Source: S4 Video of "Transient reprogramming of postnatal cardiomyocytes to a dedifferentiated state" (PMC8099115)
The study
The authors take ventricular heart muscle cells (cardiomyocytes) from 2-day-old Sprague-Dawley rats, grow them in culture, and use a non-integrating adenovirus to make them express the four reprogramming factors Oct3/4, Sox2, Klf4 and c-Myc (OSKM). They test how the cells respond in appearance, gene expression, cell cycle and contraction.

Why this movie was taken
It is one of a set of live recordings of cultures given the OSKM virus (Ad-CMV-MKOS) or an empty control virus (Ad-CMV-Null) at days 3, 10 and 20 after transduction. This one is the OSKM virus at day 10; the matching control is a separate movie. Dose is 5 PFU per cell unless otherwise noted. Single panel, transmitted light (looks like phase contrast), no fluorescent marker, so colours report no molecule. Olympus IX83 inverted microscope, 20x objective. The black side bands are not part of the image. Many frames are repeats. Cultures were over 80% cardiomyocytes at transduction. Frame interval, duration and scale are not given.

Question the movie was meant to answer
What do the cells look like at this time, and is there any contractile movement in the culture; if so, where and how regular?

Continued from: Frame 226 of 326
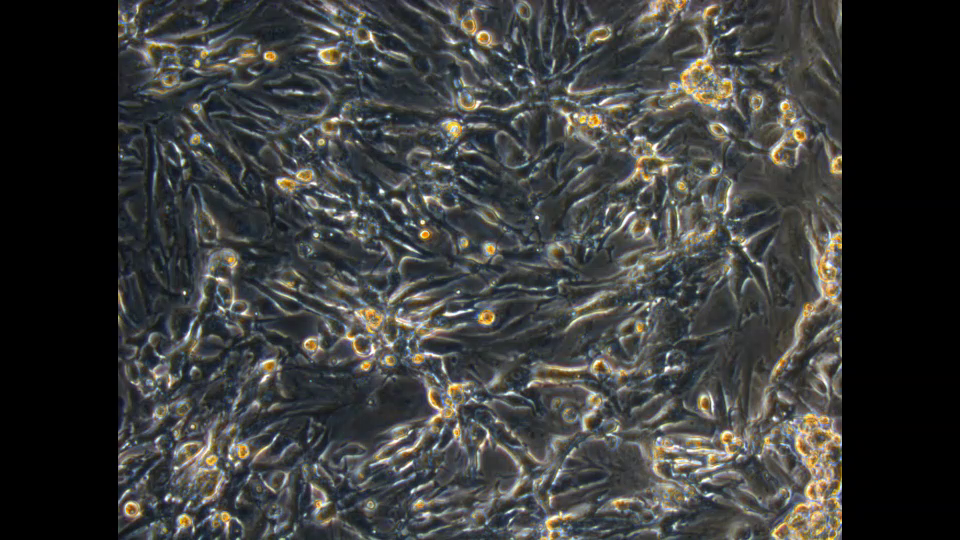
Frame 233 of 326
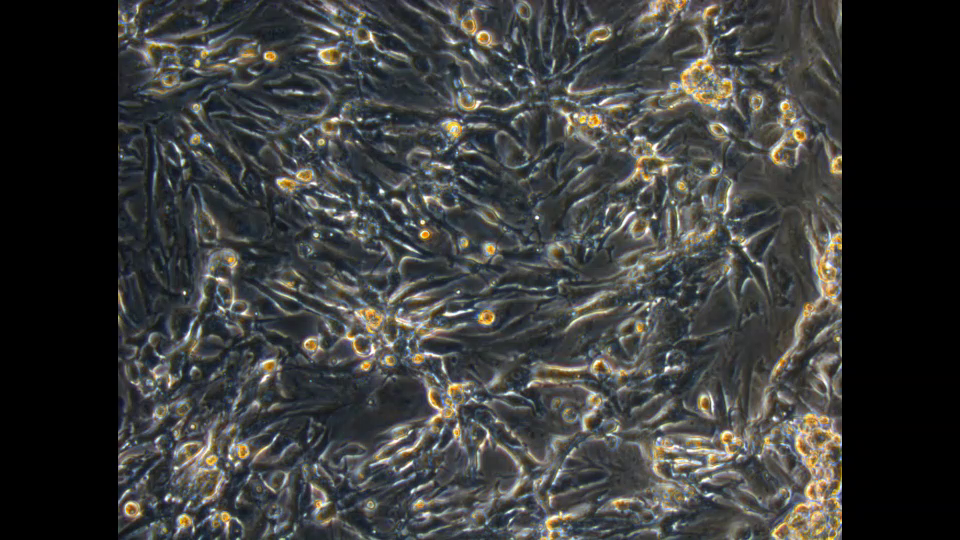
A fourth contraction is probably just starting at the mound side of the field. Late in the interval, cells along the mound edge, and to a lesser degree the star-shaped node and the cord, shift slightly in the direction of the earlier beats. The node beside the large gap and everything beyond it stay at rest, with the ring-shaped cell and the rounded cell beneath it at their wide spacing.

The movement is only about a tenth of a full beat at the edge and fades to nothing across the field. Its value lies in its place: the same side was ahead in frame 1 and at frame 74. An impulse that repeatedly enters from there implies a pacemaker region in or beyond the mounds. The nearby cells would then be shortening before the rest has been reached, though mechanical pull from contracting cells outside the view could give the same first sign.

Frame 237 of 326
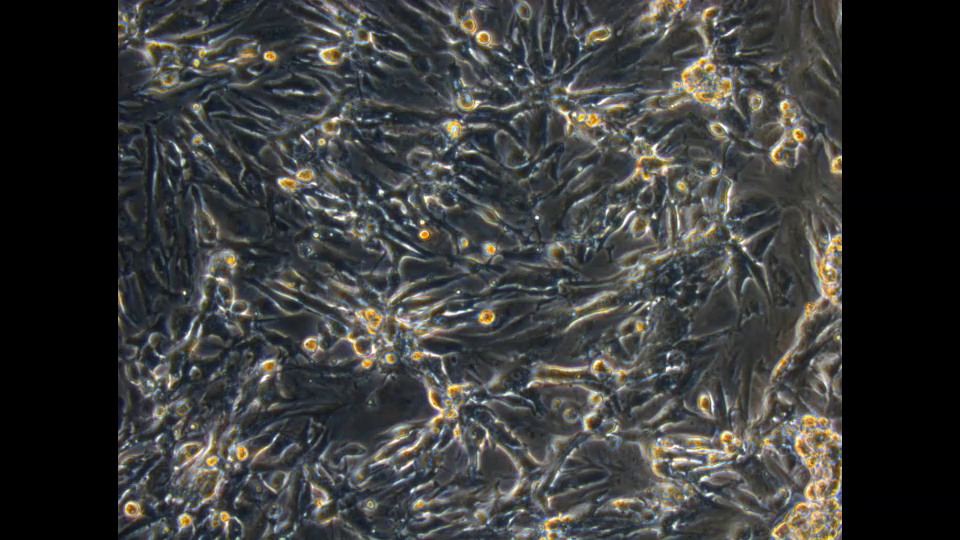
The fourth beat spreads through the layer and nears its peak. Cells converge on all the nodes that moved before: the ring-shaped cell drops and the rounded cells rise in the node beside the gap, the cord and star-shaped node are pulled up, and the mounds shorten with them. The movement that had only begun at the mound edge has now crossed to the far side, where displacement is almost complete.

Spread from one edge over the whole field in a single visible step means that conduction, not slow passive creep, carries the signal. The node beside the gap is again slightly behind, with the ring-shaped cell still part of the way down. In other cultures fibroblasts can relay an impulse between cardiomyocytes, with added delay (PMC3123623), so a layer mixed with non-myocytes can still beat together. This onset comes about 100 frames after the third, much longer than the earlier gaps of about 70 and 60, so the rhythm is irregular in frame count.

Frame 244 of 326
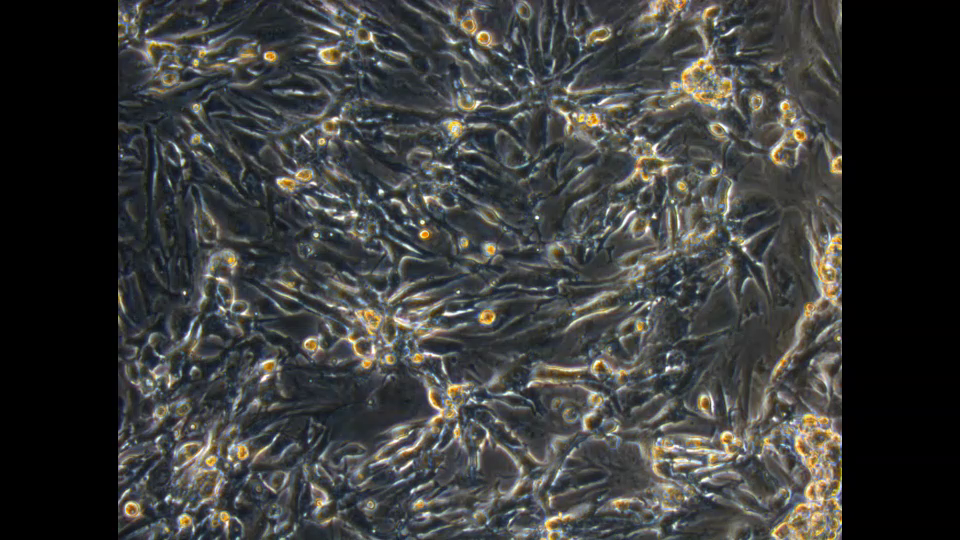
The layer holds full contraction and then begins to relax. Shortening is complete on all sides in the middle of the interval, including at the node beside the gap, where the ring-shaped cell has been drawn fully down. By the end most of the field has given up about two fifths of it, and the cord has recoiled through its resting place. The node and the stream leading from it still keep about four fifths.

Relaxation therefore starts around the cord and star-shaped node before the node, in the order in which they contracted. Late activation alone would explain this, but cells at the node may also clear calcium more slowly or be stretched by released neighbours. The strength and pattern equal the earlier beats despite the long rest before it, so the extra rest did not visibly strengthen the contraction.

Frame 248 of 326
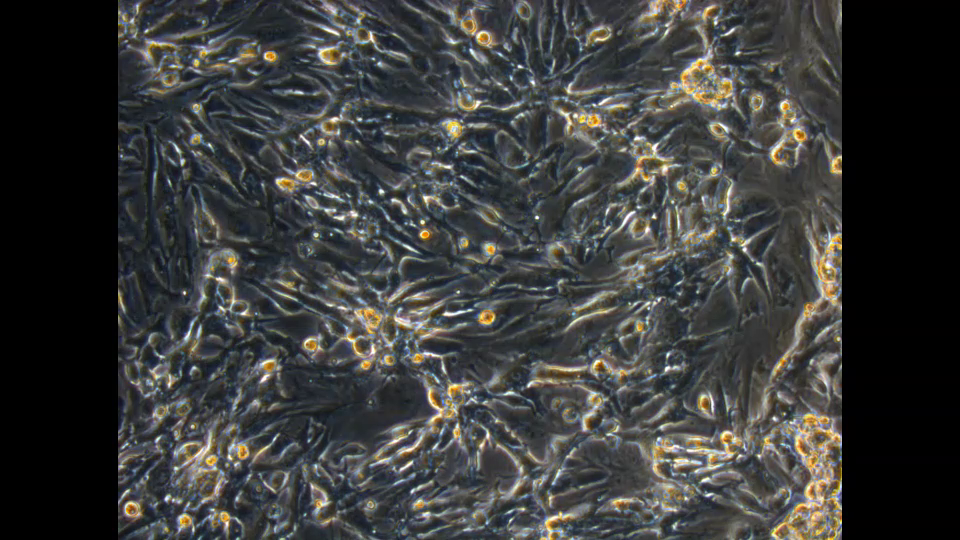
The layer completes most of its relaxation from the fourth beat. The ring-shaped cell rises, the rounded cell beneath it drops, and the mounds, streams and other nodes spread back at the same time, until roughly a sixth of the movement is left in most places. The node beside the large gap is last again, with about a third of its shortening still to lose.

The same site has now lagged in all four relaxations. A fixed local difference, such as slower calcium removal, delayed excitation or greater stiffness where many spindle cells meet, is more likely than chance. The cord lies slightly past its resting position, pulled by cells that are still letting go. The beat as a whole remains a single twitch shared by the field, with a clear shortening and return.

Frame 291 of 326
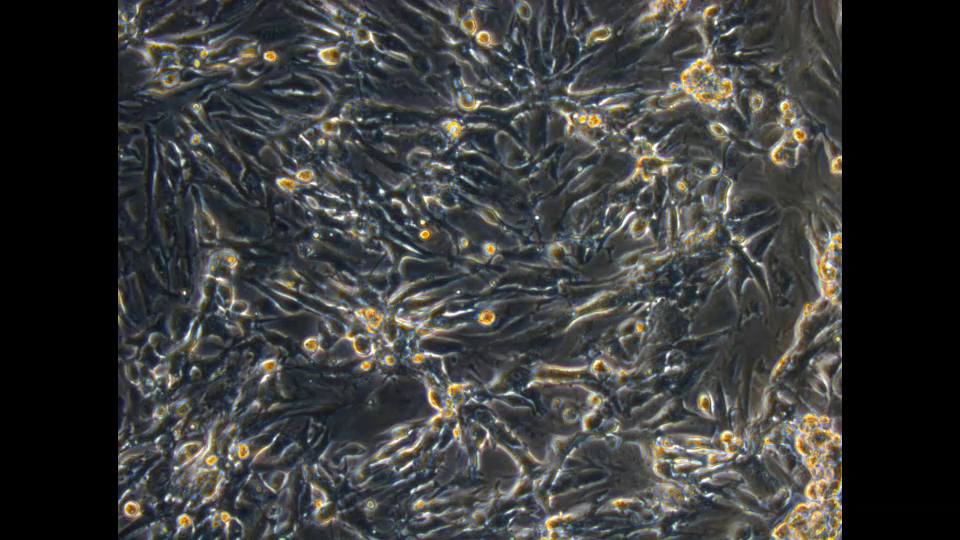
The culture returns to diastole after the fourth beat. The node beside the large gap settles last, and the cord, the star-shaped node, the mounds and the spindle-cell streams then hold the same resting arrangement as before.

Four contractions have left the layer where it started, so its attachments are stable and the displacement is elastic. With intervals of about 70, 60 and 100 frames between onsets, the present rest is not unusually long and does not show that beating has stopped. The unevenness could come from a variable pacemaker or from impulses that die out before reaching this field. Frame counts cannot separate it from uneven recording.

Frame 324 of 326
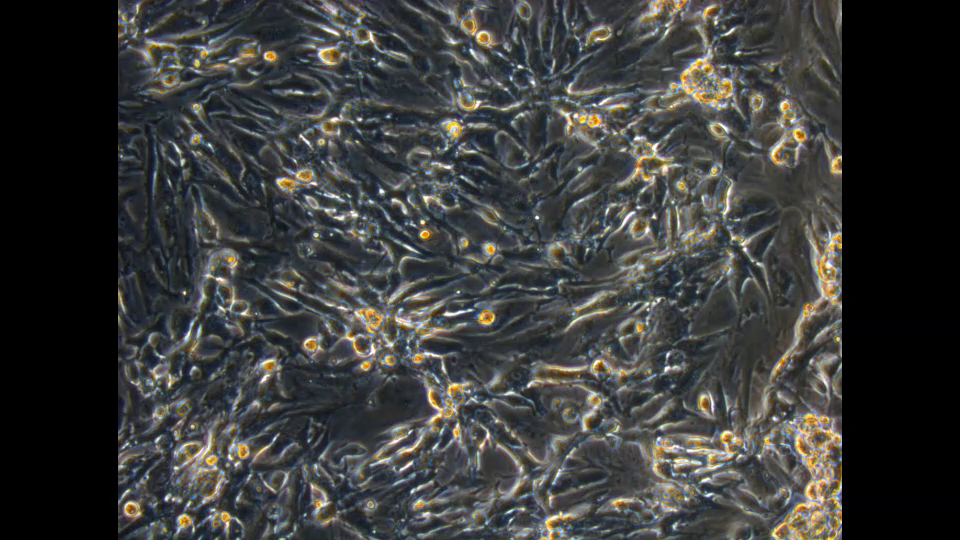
The movie ends with the whole layer in diastole. The ring-shaped cell and the rounded cells below it keep their resting spacing, and the cord, the mounds and the spindle-cell streams stay still. About 90 frames have passed since the fourth beat began, still less than the longest earlier interval, so this last pause does not show that the culture has stopped.

Overall, ten days after OSKM delivery this field still beats: four brief contractions drew cells toward nodes across most of the layer, each with a full return, similar strength and the same pattern. The responsive cells therefore retain excitable membranes, calcium cycling and working myofibrils, and they are coupled well enough to contract together. The beats are small and unevenly spaced, with long rests between them. Whether the spindle cells contract or are pulled, and whether OSKM slowed the beat, needs cell-type markers and comparison with control cultures.

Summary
Neonatal cardiomyocytes beat when a pacemaker impulse spreads through gap junctions, calcium rises and sarcomeres shorten. Ten days after OSKM delivery, the culture is a crowded layer of mostly spindle-shaped cells in streams or radiating from nodes, with thick cords and raised mounds of rounded cells (frame 1). This architecture persists to frame 324, with no clear net migration, growth or detachment.

The layer still beats as a coupled whole. Four contractions draw cells toward many nodes at once, at frames 1–9, 74–85, 136–143 and 233–248, each followed by a full return to the same resting arrangement. The movements are small, at most about a fifth of a rounded cell's diameter, but their pattern and strength repeat closely. In the three beats whose onset was caught (frames 1, 74 and 233), the side bearing the large mounds led and the opposite side followed, which suggests a conducted impulse. The node beside the large gap relaxed last each time. Between beats every site rests together.

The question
The cells are mostly narrow and aligned, with nodes, cords, mounds and scattered round cells. Contractile movement is present across most of the field, including the node beside the gap, the granular cord and star-shaped node, and the mounds. The stream at the edge opposite the mounds and the floor of the cell-poor gap hardly move.

The beats are coordinated but not regular: onsets are about 70, 60 and 100 frames apart, and no fifth comes before the end. Frame timing is not given, so this is relative spacing and no rate in real time can be stated. The matching control at day 10 beat about 17 times in a similar number of frames, at intervals of roughly 12 to 28 frames, and its cells were gathered in large clumps. If both were recorded and played at the same speed, the OSKM field beat several times less often. One field each cannot prove that OSKM caused this, and cell identity needs markers.

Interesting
1. Shortening began on the mound side and crossed to the far side within a few frames. A pacemaker group may sit in or beyond the mounds. I am fairly confident of the order and less so of its cause, since contracting cells outside the view could also pull first. Fast calcium or voltage imaging, before and after gap-junction block, would separate electrical conduction from mechanical tugging.

2. A mostly spindle-shaped layer beat together. The spindle cells could be dedifferentiated cardiomyocytes that still contract, or non-myocytes that relay current or are pulled passively. In paired cultures, fibroblasts can link cardiomyocytes electrically, but they slow propagation and do not steady the beat interval (PMC3123623), which would fit this uneven rhythm. Troponin and vimentin staining after imaging, with lineage tracing, would show which cells shorten.

3. The node beside the gap always relaxed last, and the cord swung slightly past rest as it let go. Late activation, slower calcium removal or greater stiffness at the node could explain this. Calcium imaging combined with traction-force mapping under electrical pacing would distinguish them, and pacing would also show whether the long rests reflect missing impulses rather than cells that cannot respond.

